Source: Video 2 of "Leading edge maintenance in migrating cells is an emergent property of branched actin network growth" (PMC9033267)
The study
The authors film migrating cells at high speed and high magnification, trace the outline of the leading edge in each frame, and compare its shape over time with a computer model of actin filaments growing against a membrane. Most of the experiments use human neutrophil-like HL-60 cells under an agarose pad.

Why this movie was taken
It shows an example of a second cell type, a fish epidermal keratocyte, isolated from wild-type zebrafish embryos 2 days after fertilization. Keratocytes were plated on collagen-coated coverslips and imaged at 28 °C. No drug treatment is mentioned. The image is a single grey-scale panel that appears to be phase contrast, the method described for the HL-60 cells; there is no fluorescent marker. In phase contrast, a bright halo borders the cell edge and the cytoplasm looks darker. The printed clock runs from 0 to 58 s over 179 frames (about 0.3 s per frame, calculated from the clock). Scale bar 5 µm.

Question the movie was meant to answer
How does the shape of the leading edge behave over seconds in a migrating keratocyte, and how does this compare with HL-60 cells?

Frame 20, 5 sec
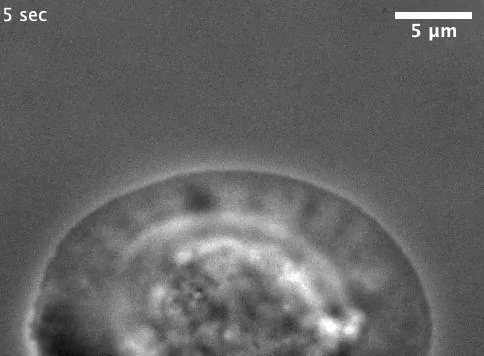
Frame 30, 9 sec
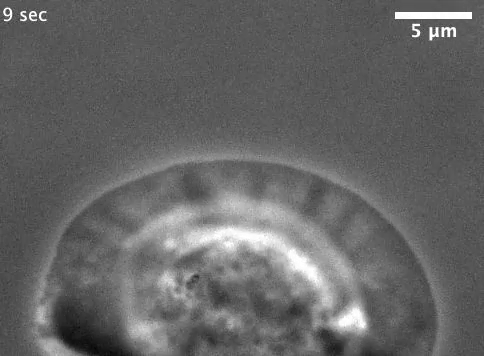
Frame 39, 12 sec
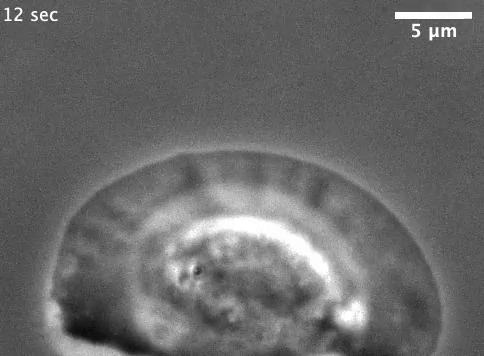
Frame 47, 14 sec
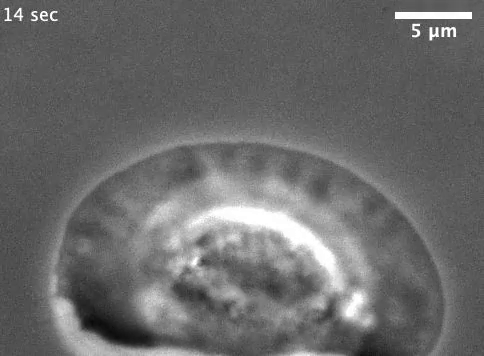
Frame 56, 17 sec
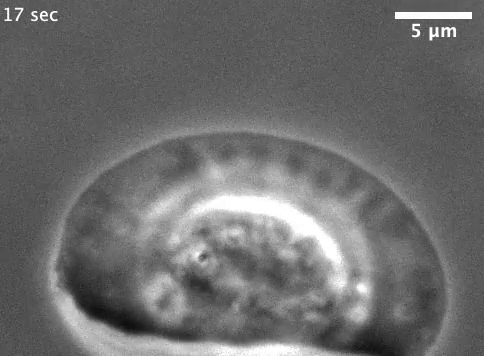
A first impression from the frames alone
The body's front rim brightens during each flank retraction and fades in between, as if the body thickens and flattens in pulses. Seen: the bright arc along the front of the body builds from about 4-5 s, is strongest at about 9-25 s, and is almost gone by 33-36 s. Faint concentric bands return at about 53-58 s. The first brightening accompanies and outlasts inward movement of one ragged flank (about 5-14 s). The return coincides with collapse of the opposite flank. Known: phase contrast at a steep thickness step gives a bright rim. Inference: a retracting flank may push cytoplasm into the body, steepening its front, and the body then flattens as the cell spreads. A simple focus drift fits less well, because the dark granules stay sharp at 53-58 s while the bands return. The earlier notes describe the rim but do not link it to the flanks.

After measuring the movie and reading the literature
Cell body's bright front rim tracks cell width
In the one crawling fish skin cell filmed, the bright band along the front of the cell body strengthened during both observed side retractions and faded as the cell widened, which may mean that the body bulges and flattens, although its height was never measured.

Three tests that the idea needs could not be run: body height, focus position and a second keratocyte. What follows rests on one cell.

A keratocyte crawls with a flat lamellipodium ahead of a thick body, whose front carries bright concentric bands in phase contrast. The first reader saw them strengthen during flank retractions and fade in between. That holds for 2 of 2 retractions, the second cut off by the movie's end, and 1 of 1 re-spreading. Contrast rises from about 45 to 83 grey levels at 20 s, falls to 19 at 42 s and returns to 41 by 58 s. The left flank moves in 2.3 µm during 0-16 s; the right retracts 1.7-1.9 µm, mostly after 50 s.

The cleaner description is that the rim mirrors cell width. Levels oppose (r = -0.92), and so do rates of change (r = -0.86 to -0.94, exceeded by no circular shift). The fading and second brightening pass the same rim level at nearly the same width (27.44 and 27.51 µm; 27.13 and 27.26 µm). From 23 s, area grows from 290 to 317 µm² as the rim fades.

Several measurements go against a simple story. The first brightening comes at narrower widths than the fade, and the less saturated outer band follows more weakly (r = -0.78). The rear halo stayed bright while the rim faded. The rim peak is clipped. Body texture is sharpest when the rim is weakest, so the first reader's argument from sharp granules is not secure. Against a pure focus drift, leading-edge sharpness is flat, although small shifts are not excluded. Near-fixed band spacing suggests that diffraction from a raised edge contributes (inference).

My reading is that the body front becomes steeper or taller when this cell is narrow (about 55 %). That retraction pushes cytoplasm forward is untested (about 30 %). Body rolling, known in keratocytes, is the main rival.

The source paper crops out the body and plots only the leading edge of this cell. The other four movies opened show HL-60 cells and cannot test repetition. The nearest opened paper is a review in which detaching stress fibres deform and rotate the body; the rim's tie to width is what remains new. Barnhart 2010 on oscillatory rear retraction could not be found. I rate this a modest new case of known shape coupling. Quantitative phase or volume-dye imaging of several cells over several cycles would decide it.

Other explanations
(1) Internal rearrangement or rolling of the body past its front. About 22 %. FOR: keratocyte bodies rotate (PMC6050267; PMC12582641); granules turn over in this movie. AGAINST: does not by itself predict the tie to width. Untested: rolling was not tracked.
(2) Defocus or diffraction as the sole cause. About 17 %. FOR: two bands with near-fixed spacing of about 1.8 µm, as from a raised or out-of-focus edge (inference); fine body texture is highest when the rim is weakest (9.2 at 36-47 s, 6.3 at 52-58 s), which weakens the first reader's argument that granules stay sharp. AGAINST: constant leading-edge gradient; texture-rim r only -0.33. Digital blur is not true defocus, so a shift of a few tenths of a micrometre is not excluded.
(3) Display scaling or lamp flicker. Under 2 %. Background flickers by a few levels without following the rim.
(4) Chance coincidence of slow trends. About 4 %: the rate test is stronger than the level test, but still has about 1.5 cycles.

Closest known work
Nearest opened: PMC12582641 (passages), a review proposing that stress fibres detaching at the rear deform the soft keratocyte body, which then pushes and rotates. Same: contraction coupled to body deformation. Left as new: front-rim brightness that mirrors cell width over seconds, in 1 cell.
PMC6050267 (opened): 3D confocal of rotating stress fibres; no width or height pulses in the passages read.
PMC10449835 (opened): reversible lamellipodium thickness changes with speed and turning. Same: dynamic 3D shape. Differs: lamellipodium, not body; finds no difference in cell volume or nuclear height between modes.
PMC3086868 (opened): outline and aspect-ratio oscillations, 100-400 s, on high adhesion. Same: flank and width dynamics. Differs: 2D and slower. It cites Barnhart 2010 "Bipedal locomotion in crawling cells" for oscillatory rear retraction; that paper was not found, so overlap with it is unchecked.

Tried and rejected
Rim brightening opposite the retracting flank: no clear side bias by sector.
Central area as a proxy: constant within 1-2 %, uninformative; the whole outline gives 9 %.
Rear halo as a body-height proxy: does not follow the rim; near saturation.
Body texture as a focus proxy: ambiguous; low at both ends of the movie.
A fixed 2.6 s lag: seen in levels, but nearly flat from 0 to 2.6 s in rates, so not claimed.
Outer band as an unsaturated check: same direction, weaker.
Early width (before about 15 s) is of the visible part only, because the cell's rear lies below the frame.

